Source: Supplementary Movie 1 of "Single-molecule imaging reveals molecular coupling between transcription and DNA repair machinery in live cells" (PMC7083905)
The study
The authors image Mfd in living, growing Escherichia coli (K-12 MG1655). Mfd acts on stalled RNA polymerase and links it to the nucleotide excision repair proteins UvrA and UvrB. They measure how long Mfd stays bound to DNA in strains with deleted or mutated uvrA or uvrB.

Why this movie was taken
It is an example of the raw continuous recordings from the strain lacking the uvrB gene. Mfd is fused to the yellow fluorescent protein YPet and expressed from its native chromosomal locus, so the only fluorescent label (shown in greyscale) is Mfd-YPet. Cells in early exponential phase lie on a treated coverslip in a flow cell at 30 °C under flowing rich medium; no DNA-damaging treatment is stated. Single panel, near-TIRF illumination with a 514 nm laser, 0.1 s exposures taken back to back with no dark interval; 150 frames, printed clock 0.1 to 15.0 s. Scale bar 5 µm.

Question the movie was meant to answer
How is Mfd-YPet signal distributed in living cells without UvrB, and how does it behave over time under continuous imaging?

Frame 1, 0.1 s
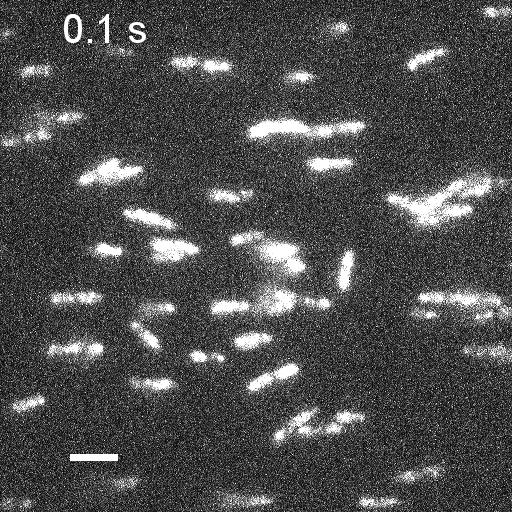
These rod-shaped E. coli carry their whole Mfd pool as Mfd-YPet, made from its own gene, so the signal reports where Mfd is but not whether it is bound. Mfd is a DNA translocase that recognises stalled RNA polymerase, pushes it forward or strips it off the DNA, and can recruit UvrA and UvrB for excision repair. With no UvrB, that handover cannot be completed; Mfd, possibly with UvrA, may therefore leave DNA on a different schedule, which is what the study tests. No damaging treatment is stated, so polymerases that stall during ordinary transcription are the likely substrates.

At the start of illumination, Mfd fills much of most cell bodies, as expected if many mobile molecules blur together with bound ones during each 0.1 s exposure. Several rods show brighter patches or two lobes, which could be Mfd over separate nucleoids, cells near division, or adjoining sisters; without a DNA or membrane marker I cannot tell. Single bound molecules cannot be picked out in this crowd. Cells differ in brightness, but uneven illumination, height above the coverslip and overlap within clusters contribute, so this is not a measure of Mfd content. Continuous excitation should now bleach YPet, perhaps thinning the pool enough to expose long-lived molecules.

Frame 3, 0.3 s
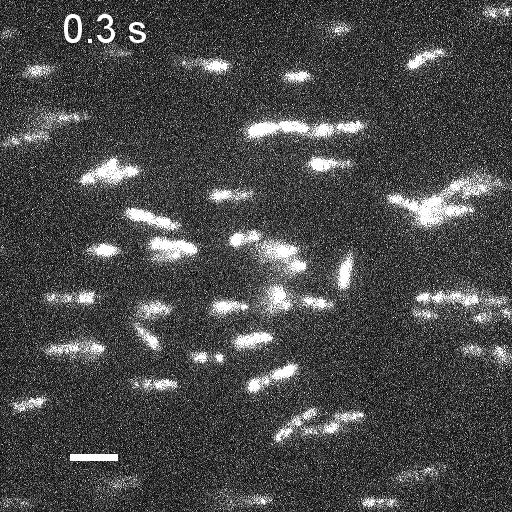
Mfd is probably already losing fluorescent copies to bleaching while the surviving ones shuffle within each cell. The fall is uneven: in the end-to-end pair near the top of the field, one sister fades steadily over these 0.2 s while its neighbour stays bright, and in the rod just below the brightest chain, Mfd signal persists in one half as the other thins. The brightest rod in that chain now resolves into two lobes, which fits separate nucleoids or two unseparated sisters.

Earlier work counted only about twenty Mfd per E. coli cell, so losing a few, or a few diffusing deeper than the illumination reaches, could change a cell this much. Mobile Mfd can also cross a good part of a micrometre per exposure, so the shifting patches need not mean binding or release. The hazy cell in the central cluster changes outline, probably because it is loosely attached and rocks in the flow. No lasting single-molecule focus is resolvable yet.

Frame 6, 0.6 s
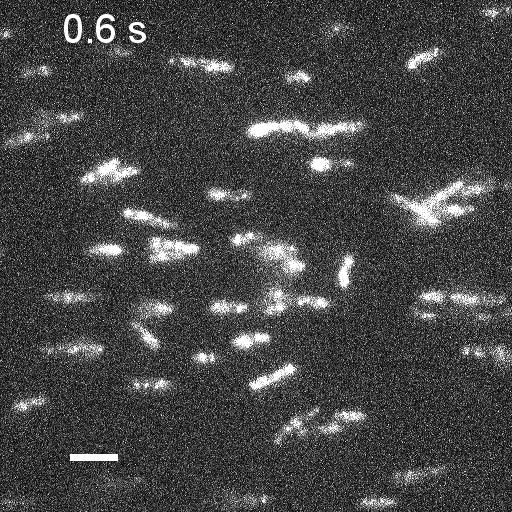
Mfd is still mostly mobile, and its fluorescent pool is shrinking. Most cells are dimmer than 0.3 s ago, probably through YPet bleaching, since protein loss or dilution by growth would take far longer. In the crowded group toward the right, the common glow has thinned enough for individual rods to stand out.

Within cells, Mfd redistributes faster than the pool declines. In the tilted rod below the central cluster, signal fills the gap between two lobes, while the rod just above it goes from evenly filled to two-lobed. Such lobes are therefore poor evidence for separate nucleoids. The end of the top pair that had faded doubles in brightness within one exposure while its partner hardly changes, which bleaching cannot do; molecules probably moved back into the illuminated layer or, if this is one cell, along it.

One exception is the rod below the brightest chain, where a compact Mfd patch has stayed in the same half throughout. It could contain slow or DNA-bound molecules, or simply mark a brighter sister.

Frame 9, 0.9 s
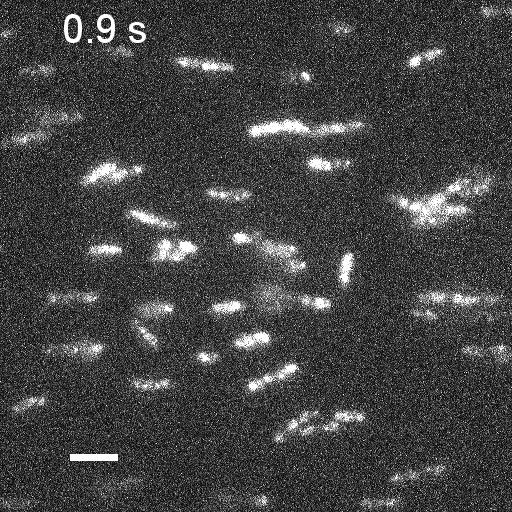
Mfd molecules still exchange within cells over tenths of a second, but a few cells are now dim enough for compact signals to emerge. In the small rod near the top, the pool thins until a tight spot remains at one end; in the rod at the upper edge of the central cluster, Mfd draws into one end and stays there for about 0.3 s. A freely diffusing molecule should smear within one exposure, so slow or DNA-bound Mfd is plausible, though a few overlapping molecules would look similar and this is far too short to give a binding lifetime.

The compact patch below the brightest chain, which I singled out earlier, has now spread toward mid-cell, so it was at least partly mobile Mfd. The hazy central cell loses its lobes and becomes a diffuse disc, probably because it tips or lifts out of focus. In the crowded group the rods keep their places while Mfd signal shifts along them, drawing back toward their junction in one rod and breaking into patches in another, so redistribution of mobile Mfd, more than cell movement, changes how separate they look.

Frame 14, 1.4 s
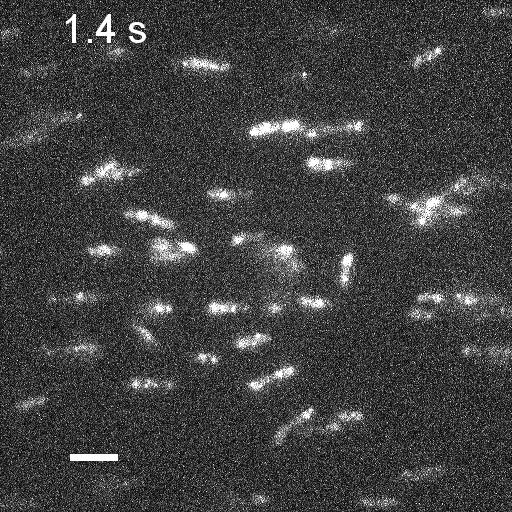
Mfd's fluorescent pool keeps shrinking, most likely through bleaching, and with less of it left, uneven local accumulations stand out. The upright rod right of the central cluster stays filled until about 1.1 s, then holds two lobes to 1.4 s; the rod above the cluster loses signal from one end while Mfd remains in the other half. Either could reflect slower molecules or just few copies left.

In the tight clump left of centre, one bright patch stays put for the whole half second as its surroundings flicker, the best candidate so far for retained Mfd, though overlapping cells could also produce it. In the curved neighbour to its right, signal switches from the lower end to the upper part between 1.1 and 1.2 s, as mobile molecules or a rocking cell would do.

The small top rod's spot, which I flagged, dissolves by 1.2 s before a fainter point appears nearby, so continuous binding is not supported there. The hazy cell's disc thins to a small spot, probably through bleaching plus a change in tilt.

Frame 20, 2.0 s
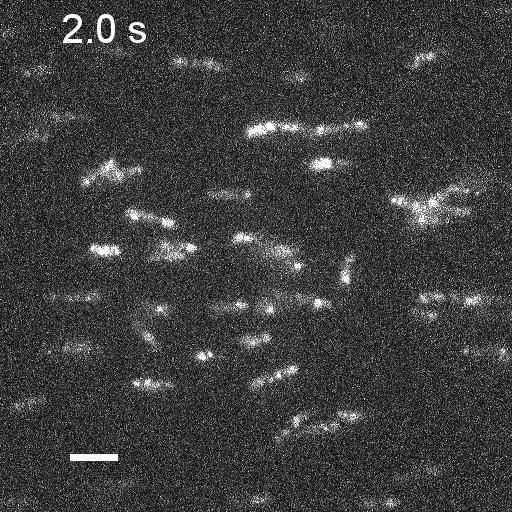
With the fluorescent pool depleted, a few Mfd molecules now look more like retained ones than moving crowds. In the dim rod below the tight clump, a small Mfd focus holds its position for all 0.6 s while the rest of the cell darkens; DNA-bound Mfd is plausible, though I cannot tell how many molecules it contains. The clump's patch also persists, but weaker.

Other accumulations end abruptly. In the rod above the central cluster, Mfd stays concentrated in one half until 1.7 s, then within about 0.2 s only a faint, even glow remains along the cell. Release into the mobile pool would do this, but so would bleaching of a few copies. A tight spot meanwhile appears at the lower end of the curved cell and stays through 1.8 to 2.0 s.

The hazy cell's disc returns from 1.5 to 1.9 s, so its earlier thinning was not mainly bleaching; rocking fits better. The upright rod's two lobes were also transient.

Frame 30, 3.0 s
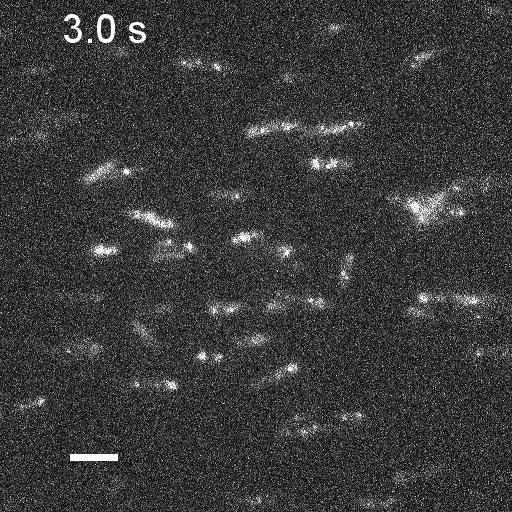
The shrunken fluorescent pool now lets some retention candidates be followed to an end, while elsewhere Mfd clearly remains mobile. The focus I singled out in the dim rod below the tight clump persists to about 2.4 s, roughly a second in all, broadens, then leaves only haze by 2.7 s. That order suggests slow or DNA-bound Mfd regaining mobility, though bleaching of one copy among others would look similar. The spot at the clump's end nearest the central cluster survives the whole second, whereas the curved cell's end spot is already gone by 2.2 s.

In the small rod below the clump, two Mfd patches give way at 2.5 s to a single sharp spot between them; both ends are faintly lit again within 0.1 to 0.2 s and bright by 2.8 s. That loss was not permanent bleaching; brief YPet dark states or movement out of the illuminated layer are likelier. In the rod just below the central cluster, Mfd shifts from one half to the other over about 0.5 s, then splits into two spots, as mobile molecules would. The brightest chain dims but stays filled, still too crowded for single-molecule reading.

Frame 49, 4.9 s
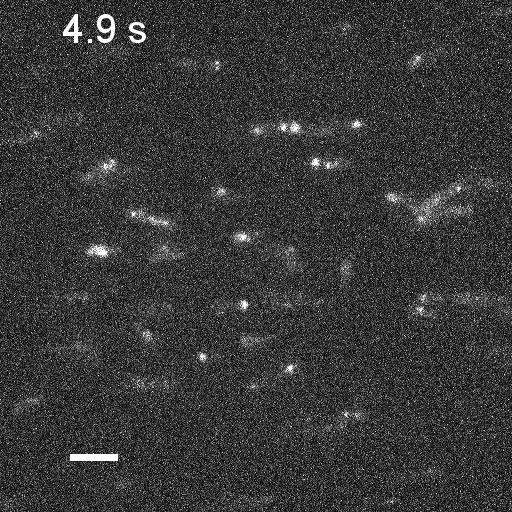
Mfd-YPet is now sparse enough in many cells that bound-looking molecules outlast the mobile haze. In the rod just below the central cluster, where Mfd was still shifting, a tight focus forms at one end by 3.1 s and stays there to 4.9 s. The tilted rod below the cluster gains a fixed end focus from 3.7 s, and in the isolated rod near the top right one has kept its place since at least 2 s. These stays are too long for free diffusion, so DNA-bound Mfd, perhaps on a stalled polymerase, is likely. The brightest chain also resolves into separate foci, and one near the junction of its two rods keeps its position from 3.2 s.

The clump's end spot lasts until 4.8 s and is gone by 4.9 s, nearly three seconds in total. The clump's overall signal drops in the same exposure, which fits bleaching better than release into the cell, so this sets only a minimum binding time.

In the small two-spot rod, one focus fades after joining or blurring into the other near 3.9 to 4.1 s, and the survivor then stays sharp in place. In the rod above the clump, Mfd gathers at one end at 3.9 s and then spreads again, showing that a mobile pool remains.

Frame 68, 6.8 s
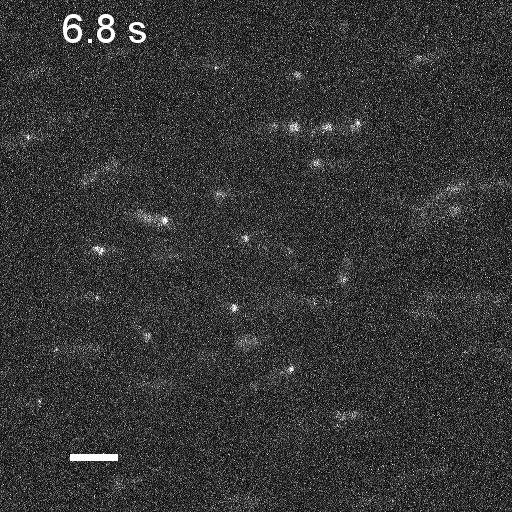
Mfd is now in a regime where bound-looking molecules come and go one at a time, and one ending shows release directly. The end focus in the rod just below the central cluster holds until 6.0 s, 2.9 s in all. It then broadens into a wandering patch while the cell keeps most of its signal, so Mfd was set free rather than bleached. The patch tightens again at the same end at 6.6 to 6.7 s and about 1 µm nearer mid-cell at 6.8 s, consistent with brief rebinding or pauses.

The small two-spot rod behaves differently: its focus, in place since 2.8 s, vanishes between 6.6 and 6.7 s and most of the cell's signal goes with it, as bleaching would do. Below the brightest chain, one of two Mfd foci is lost by 5.5 s while its partner stays put to 6.5 s, then weakens and blurs, as a molecule regaining mobility might.

In the chain, the junction focus has now lasted about 3.6 s, while Mfd to its left keeps changing position; the end focus of the tilted rod has lasted 3.1 s. Retained and mobile pools therefore coexist. These durations remain lower limits, because bleaching probably ends some tracks and the general haze keeps fading.

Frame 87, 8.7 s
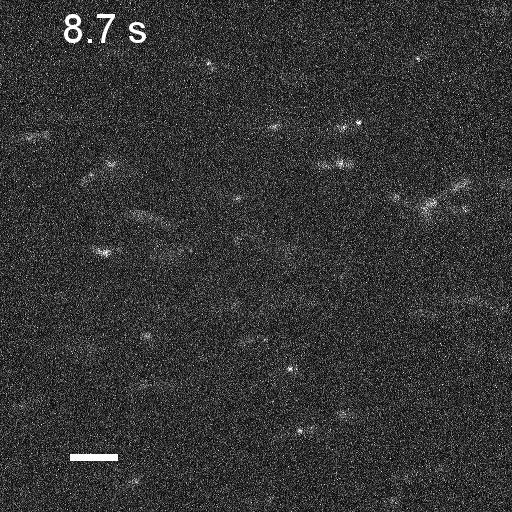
Mfd now shows clear differences in residence time between cells, with a few copies retained while others stay mobile. In the tilted rod below the central cluster, the tight end focus has held its position for 5 s, since 3.7 s. The focus in the isolated top-right rod still holds, with one-exposure gaps, after more than 6 s, and another stays put at the end of the brightest chain nearest the crowded group. DNA-bound Mfd is the likeliest reading for all three. The chain's inner foci end or move: the one near the junction keeps its place until 8.0 s, 4.8 s in all, and is gone at 8.1 s as the chain loses a matching share of signal, which favours bleaching.

In the rod below the chain, the focus I called weakening sharpens again at 7.1 s, vanishes by 7.4 s, and Mfd reappears some 2 µm along the cell, while the cell's total signal had hardly changed at first; mobility fits, but a different copy may have been caught. Mfd above the central cluster wanders, tightens from 7.8 to 8.4 s with one dark exposure at 8.2 s, then dims and shifts, as a brief pause or binding event with a YPet blink would. Without a UvrB-containing control here, none of these durations can be attributed to UvrB loss.

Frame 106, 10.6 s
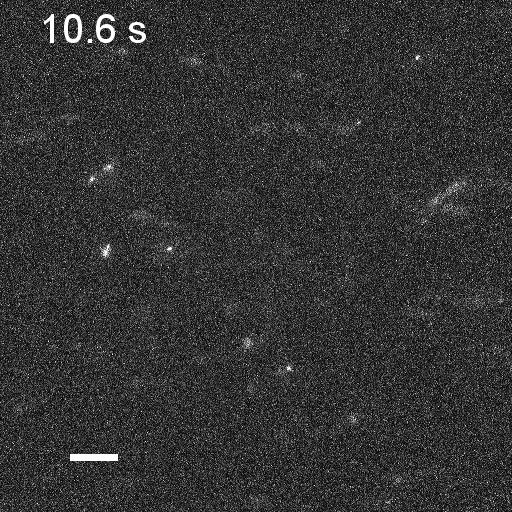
A small set of Mfd molecules stays put while most of the mobile haze around them has faded. The focus in the tilted rod below the central cluster is still in place after 6.9 s. It dims only for single exposures, near 9.1, 9.3 and 10.1 s, and returns each time to the same spot, so brief YPet dark states are likely and exchange of molecules less so. The chain-end focus also holds its position, as it has for at least 5 s; it blinks out at 10.4 s and is fainter at 10.6 s. The isolated top-right focus remains too.

Shorter retention appears elsewhere. Above the central cluster, Mfd keeps wandering, tightens at 9.3 s and again at 9.5 to 9.6 s, and is gone by 9.8 s. In the rod below the chain, Mfd shrinks to one tight spot at 9.7 s and is lost by 10.0 s, leaving only trace haze.

Mfd remains mobile in the crowded group: its bright patch gives way to signal spread along one diagonal rod by 10.3 s. Different lifetimes could reflect different Mfd complexes, but single durations this brief could also come from one random process plus bleaching.

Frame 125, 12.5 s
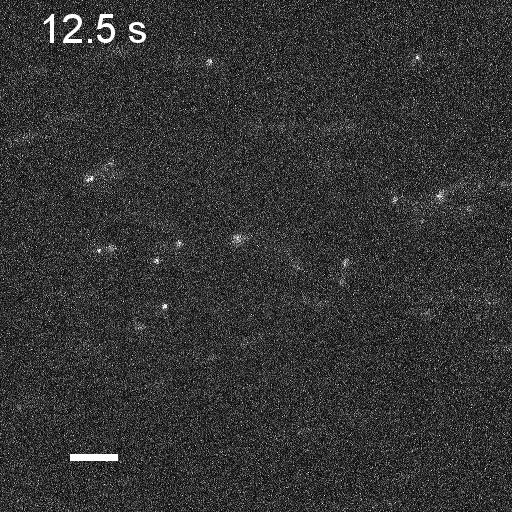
Individual Mfd molecules seem to pass between mobile and retained states, and new foci still appear even though most YPet has bleached. In the left-hand group, a tight Mfd spot shows in one rod of the clump at 10.6 s; at 10.7 s it is a hazy patch while a second spot appears almost 2 µm away, apparently in the adjoining rod. Both are present together, so these are different copies. The new one then stays put to 12.5 s, apart from one dark exposure at 12.0 s.

Retention also persists elsewhere. In the bright rod above that group, one of two foci dissolves into haze by 10.9 s while the other holds throughout; the isolated top-right focus has now held for over 10 s. The end focus in the tilted rod below the central cluster lasts to 11.2 s, about 7.5 s in all, then goes within one exposure. That cell's signal falls with it and no comparable mobile patch follows, so bleaching is likelier than release.

At 12.5 s a sharp spot appears below the left-hand group, in a rod where diffuse Mfd had gathered over the previous 0.3 s or so. That order suggests capture of a mobile copy, though recovery of another from a YPet dark state is possible: earlier work found that bleached Mfd-YPet can return to the bright state [PMC5910403].

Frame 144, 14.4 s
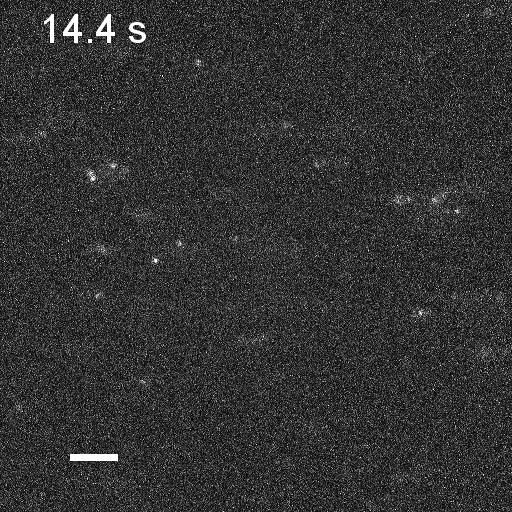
Mfd molecules continue to switch between retained and mobile behaviour, now sparsely enough to follow several endings. In the left-hand group, the tight focus that appeared at 10.7 s keeps its position for all 1.9 s, with one dark exposure at 13.9 s, so DNA-bound Mfd is likely there. Its two-spot neighbour loses one focus abruptly at 13.9 s, as bleaching would do; the other goes at 14.0 s and haze then persists in the cell, as release would do.

The isolated top-right focus ends at 13.6 s after at least 11.6 s in place. Little signal remains in that cell, so bleaching probably cut this stay short.

The sharp spot that appeared below the left-hand group at 12.5 s stays put to 13.1 s, then broadens and fades by 14.1 s, suggesting that a mobile copy paused and regained mobility, though defocus could mimic it.

The retained focus in the bright rod above has lasted 4 s, with a second spot near the other end at 14.4 s. In the crowded group, a focus present from 12.6 s stays compact but shifts back and forth by about 0.3 µm, so it is confined rather than fixed. A spot in the clump's upper rod, seen only at 12.5 s, reappears in the same place at 14.4 s; brief pauses of mobile Mfd would explain both.

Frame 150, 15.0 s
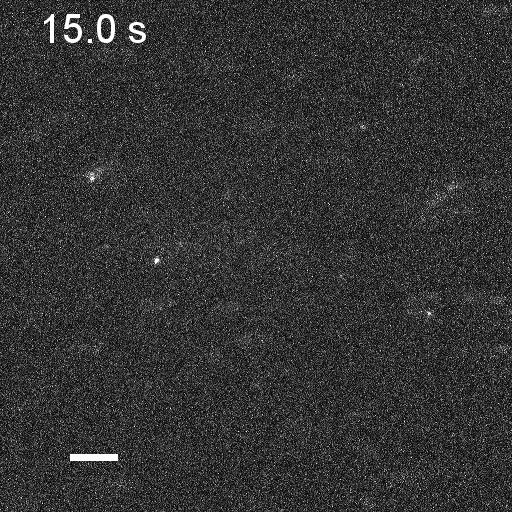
Single Mfd molecules end the movie in two states: a few held in place, while others pause for only a few exposures. The left-hand focus stays tight and fixed, now for 4.3 s apart from two dark exposures, and the one in the bright rod above has held for 4.6 s without measurable drift or blurring. DNA-bound Mfd remains the likeliest reading for both. The second spot I noted in that rod spreads into haze almost at once, so it was probably mobile.

In the crowded group, the focus held since 12.6 s blurs at 14.9 s and is lost by 15.0 s; blurring before loss favours release over bleaching, though neighbouring mobile Mfd could mimic it. In the cell below this group, Mfd spreads and then sharpens about 1 µm away. Another spot tightens for only 0.2 to 0.3 s in the upright rod between the groups.

Earlier live-cell work put Mfd's mean residence at about 18 s in cells with UvrA and 30 s without it [PMC5910403], so bleaching here probably truncates long events; measuring the effect of UvrB loss needs dark intervals and control strains.

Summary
Mfd is a DNA translocase that recognises stalled RNA polymerase, pushes it forward or strips it off, and can recruit UvrA and UvrB. These cells lack UvrB, so that handover cannot be completed. At 0.1 s Mfd-YPet fills most rods, as a largely mobile pool blurred over each exposure would. By 0.9 s most cells are dimmer and the signal has redistributed within tenths of a second, showing mobility. Total signal in the cells halves by about 1.7 s, probably mainly by bleaching, since 15 s is too short for much dilution by growth.

From about 2 to 5 s the thinning pool exposes compact foci. Some hold position for 3 to 5 s, as in the rod below the central cluster (3.1 to 6.0 s), and a few much longer: about 7.5 s in the tilted rod (3.7 to 11.2 s) and at least 11.6 s in the isolated top-right rod (to 13.6 s). These stays are too long for free diffusion, so this Mfd is probably DNA-bound. Other copies wander, pause briefly or spread back into haze. After about 7.5 s new foci roughly replace those lost, and a few remain at 15.0 s. Polymerases stalled in ordinary transcription are the likely partners, though none is labelled; in UvrB-containing cells, blocking transcription removed most Mfd foci [PMC5910403].

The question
The movie answers this partly. Without UvrB, Mfd-YPet is spread through most cells at first (0.1 and 0.9 s), with no single molecules resolvable. As fluorescence falls it resolves into a mobile haze plus compact foci (4.9 s), then a few foci (10.6 and 15.0 s). This supports coexisting mobile and retained Mfd.

It does not give binding lifetimes. Bleaching, dark states and defocus can all end or interrupt a focus, and the retained fraction cannot be read from a fading pool. With no comparison strain, no effect of losing UvrB can be inferred; that needs dark-interval imaging of both strains.

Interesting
First, a few Mfd foci far outlast the rest while keeping one position, with only one- or two-exposure gaps (tilted rod, top-right rod, end of the brightest chain). Long binding is likely, but repeated binding at one site, or a stuck copy, is possible. Confidence is moderate that they are retained and low on why; labelling polymerase, with dark-interval imaging, would test it.

Second, endings differ. In the rod below the central cluster the focus spread into a moving patch at 6.1 s while the cell kept most of its signal, as release would do. In the small two-spot rod (6.7 s) and the tilted rod (11.3 s) focus and cell signal fell together, as bleaching would do. Confidence is moderate, because defocus and dark states can mimic either; scoring many endings at different laser powers would help.

Third, new foci keep appearing late, so their number levels off while bleaching continues. YPet recovering from a dark state, known for Mfd-YPet [PMC5910403], could resupply them, as could capture of remaining mobile copies, as suggested at 12.5 s. Confidence is low; varying the laser power would separate these.

